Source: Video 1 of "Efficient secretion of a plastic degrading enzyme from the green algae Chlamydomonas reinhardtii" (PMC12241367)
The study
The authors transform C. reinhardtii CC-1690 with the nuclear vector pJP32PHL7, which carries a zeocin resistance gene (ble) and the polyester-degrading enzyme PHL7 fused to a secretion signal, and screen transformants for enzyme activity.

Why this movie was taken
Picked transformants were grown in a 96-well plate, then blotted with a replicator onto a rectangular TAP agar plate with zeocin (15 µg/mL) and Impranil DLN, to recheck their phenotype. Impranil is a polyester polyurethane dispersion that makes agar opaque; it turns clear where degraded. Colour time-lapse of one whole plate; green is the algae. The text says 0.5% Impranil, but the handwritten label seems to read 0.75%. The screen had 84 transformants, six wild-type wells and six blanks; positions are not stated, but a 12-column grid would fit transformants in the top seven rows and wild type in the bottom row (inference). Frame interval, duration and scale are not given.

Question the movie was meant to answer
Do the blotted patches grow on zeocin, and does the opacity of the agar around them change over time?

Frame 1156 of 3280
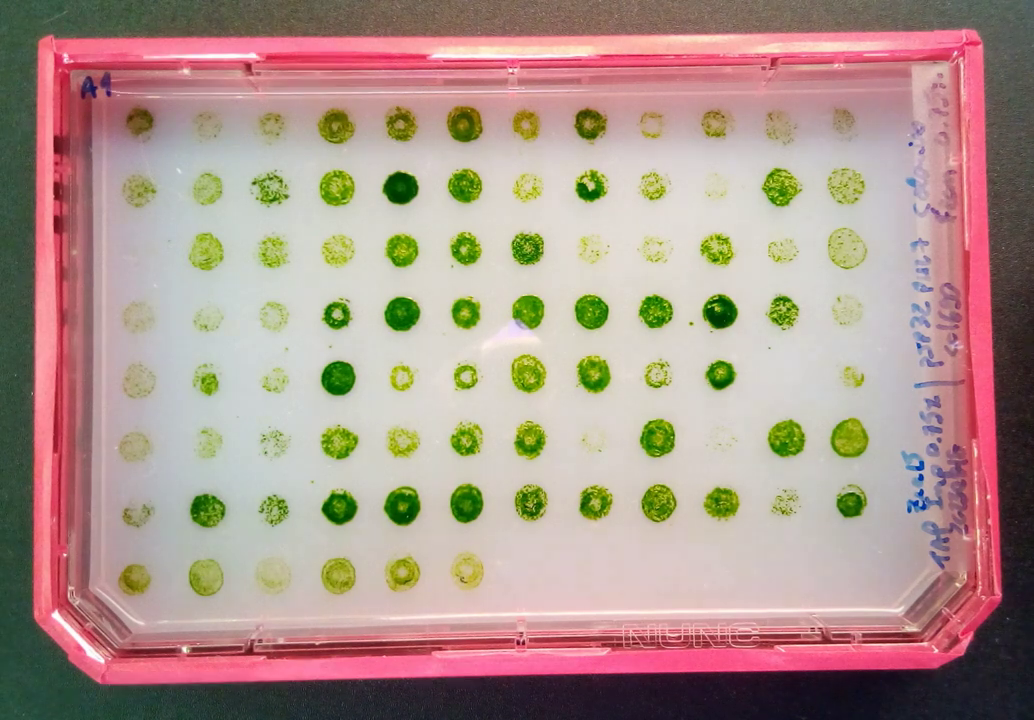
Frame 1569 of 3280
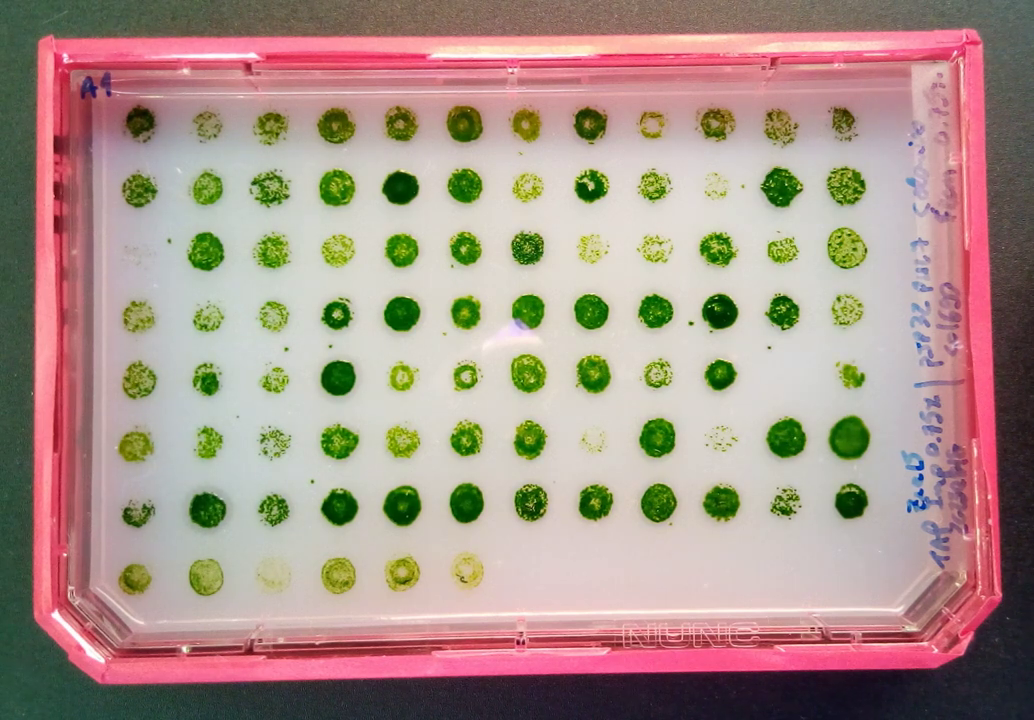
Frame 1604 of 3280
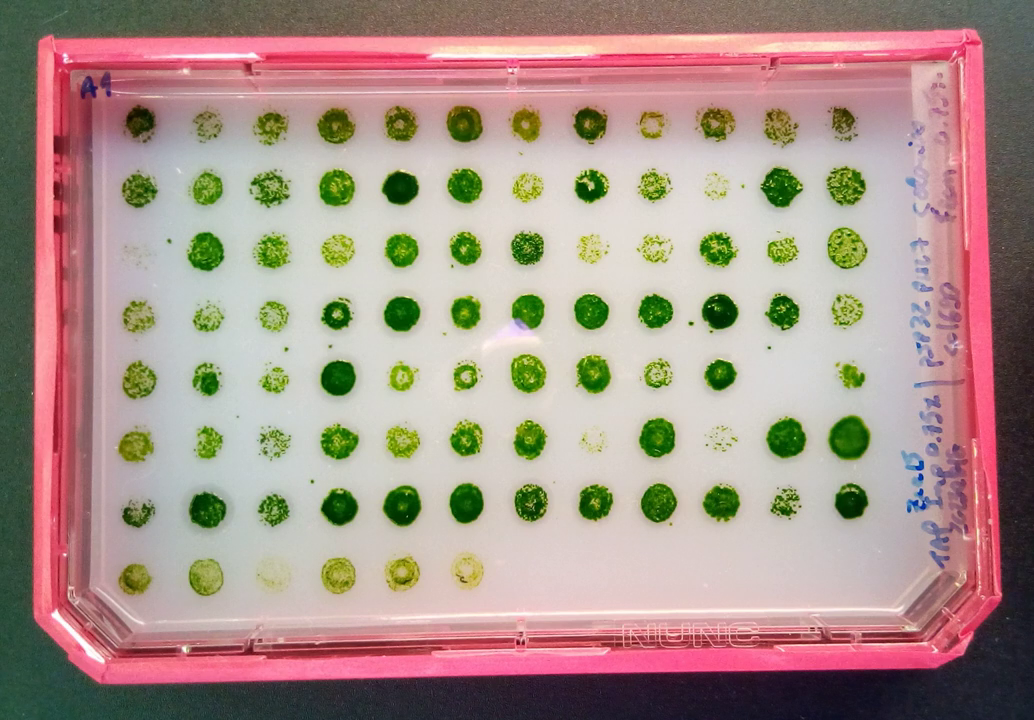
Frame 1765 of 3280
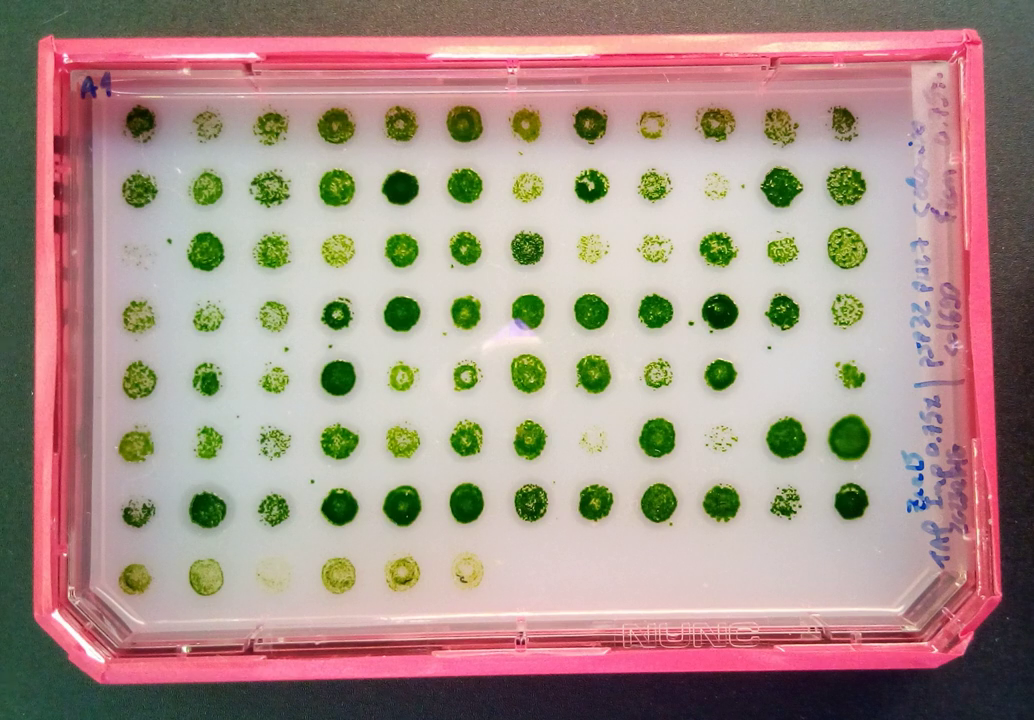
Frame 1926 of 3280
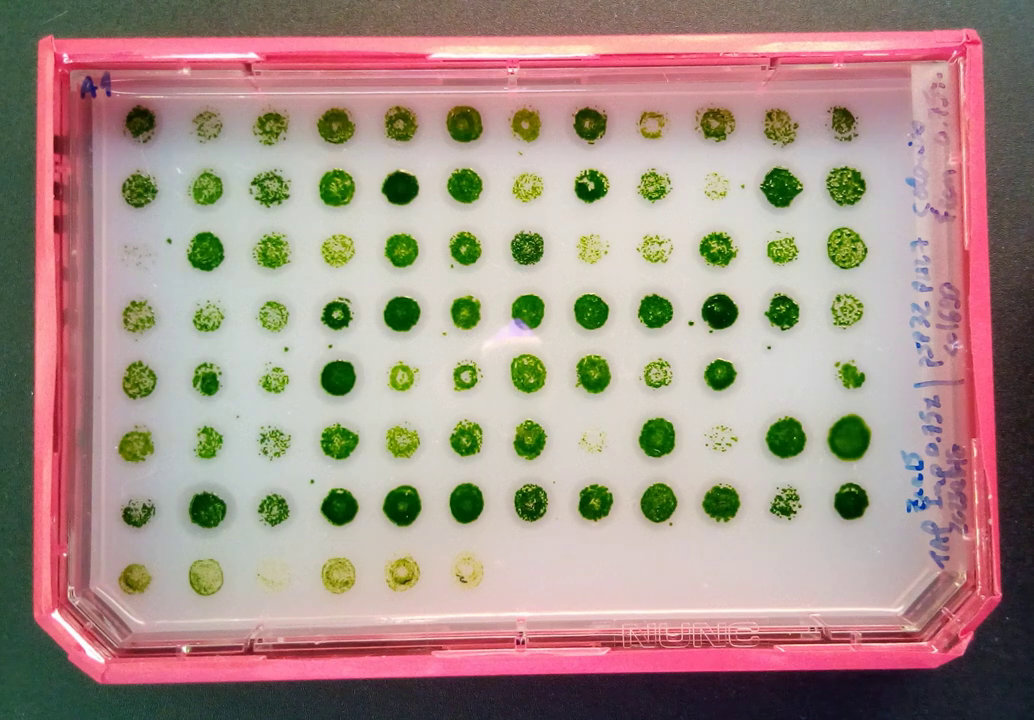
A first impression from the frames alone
Some of the fastest, densest zeocin-resistant clones make the weakest halos, and thin speckled clones make clear ones. Seen: the second-row leader is the greenest transformant from about frame 484 and dense throughout, yet its margin stays weak. The fourth to sixth seventh-row patches are equally dense with narrow margins. Sparse fourth-row patches have halos reaching past their scattered cells. The notes give a rank correlation of only about 0.45 between mass and halo. Inference: Ble and PHL7 output are uncoupled in these clones. Related Chlamydomonas vectors join ble to the cargo through a 2A peptide. If this one does too, the uncoupling would point to truncation after ble, failed 2A release, poor secretion or enzyme loss rather than simple promoter silencing. A growth cost of secretion is possible but not general, because the fourth fifth-row patch both grew early and cleared well.

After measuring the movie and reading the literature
Some dense resistant algae barely clear plastic
On one plate of drug-resistant engineered algae, 4 of the 14 densest patches cleared the plastic around them far less than usual while 5 of the 14 were among the best, so patch growth only loosely predicts clearing.

The plate asks whether zeocin-resistant Chlamydomonas patches also release the polyester-cutting enzyme PHL7, seen as darker, clearer agar around each patch. The decisive tests of cause (equal-density replating, PCR across the ble-PHL7 junction, per-cell activity) cannot be run on a movie. What can be tested is whether dense patches clear less, and as a rule they do not: of the 14 densest of 82 scorable transformants, 5 are in the lowest halo quartile and 5 in the highest (p=0.34 for the former). Of the 27 thinnest, only 7 exceed the median. Halo rises with mass overall (rho 0.38).

The named exceptions are nevertheless real. I measured how much agar just outside the cells darkened relative to agar farther out. Before halos appeared the same pixels gave 0.005 ± 0.005, and wild-type patches are about zero or less. B5, the second-row leader, is the greenest transformant early and darkest at frame 1159, yet ends at 0.012, rank 79 of 82. G4 ranks 73. G5 and G6 rank 64 and 58: below median, not among the weakest. Comparably dense E4 reaches 0.117, and G2, somewhat less dark, 0.162; the contrast in row G is plain by eye. Three of four speckled row-D patches exceed the median. Mass explains about a quarter of halo variance, measurement error is small, and there is no significant neighbour effect.

The vector joins Ble to PHL7 through a 2A peptide, as guessed. But zeocin sets a threshold for growth, and no equalisation of the stamped cultures is described. A loose link between growth and clearing is seen; uncoupling of Ble and PHL7 protein is untested. Slow narrow clearing around G4-G6 argues against complete PHL7 loss there; low output is simpler. B5 and B8 could be mispicked neighbours or truncated insertions. A growth cost remains possible: the source's own top producer lagged and levelled off below wild type in Fig. 4A, but the plate-wide correlation is opposite.

The general point is in print. Only 9-25% of resistant colonies made halos in the source, and activity varied widely. The nearest opened paper, PMC8882119, describes resistant transformants lacking the full linked gene. What is left is a clone list for one plate. Supplementary Fig. 4, the still image of these plates, could not be opened. The label and empty E11 suggest this is the set from 0.75% Impranil, and 9 of 82 patches have little or no halo at the last frame, against 83 halos counted by the authors.

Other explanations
1) Truncation after ble, or mispicked halo-less colonies, for B5 and B8. Precedent in a check. About 0.5 for those two, about 0.1 for G4-G6. Not separable here.
2) Failed 2A release or poor secretion. The 2A link is confirmed; uncleaved fusion is seen with related vectors. About 0.15; untested.
3) Growth cost of secretion. For: Fig. 4A shows the top producer lagging wild type (about 0.04 against 0.19 OD near day 3) and levelling off lower (about 0.26 against 0.31), although the text says growth was similar; among the 14 densest, mass-halo rho is -0.39, p=0.16, post hoc. Against: positive correlation over the plate; 5 of the 14 densest are in the top halo quartile. About 0.12 as main cause.
4) Unequal starting cell number. 5-day cultures were stamped with no equalisation described. Very likely adds to mass differences (0.9) but cannot alone make a dense patch halo-less.
5) Shading, glare or edge blur. Same pixels flat at frame 1159, wild type shows no drop, strong and weak dense clones share row G. Below 0.05.
6) Plate position. No significant neighbour correlation; interior patches give the same correlation. About 0.05.

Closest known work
Nearest: PMC8882119 (passages opened): truncation yields drug-resistant transformants without a full linked gene; a flanking second marker is used against it. Reporter is mClover, not secreted PHL7.
PMC12241367 (opened; source): same vector and plate type, resistant colonies without halos, wide activity spread; no halo-mass comparison.
PMC12002436 (passages opened): PHL7 clones stamped on Impranil; 61 of 84 C. reinhardtii and 51 of 81 C. incerta made halos. No mass comparison in the passages read.
PMC3427385 (passages opened): ble-2A-xylanase; about 70% of resistant lines were xyn1-positive by PCR. It argues that zeocin selects for high cargo, which these clones do not follow.
PMC5800701 (passages opened): pJP32 and relatives, wide clone spread, residual uncleaved fusion.
PMC7033495 (search abstract only): position effect.
Left as new: only the clone-level listing of halo against patch mass on this plate.

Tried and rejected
A rule that dense clones clear least: not supported (5 of 14 in the lowest quartile and 5 in the highest). A rule that thin clones clear well: 7 of 27 above median. Glare, drift and edge blur. Plate position. A plate-wide growth cost (positive correlation). My first ring measure gave 0.03 at empty E11, so quoted halos use the self-referenced measure. E7 could not be scored with it. Top-row, left-edge and glare-affected patches are less reliable. Early growth was not used as a measure of Ble because inoculum was not equalised.

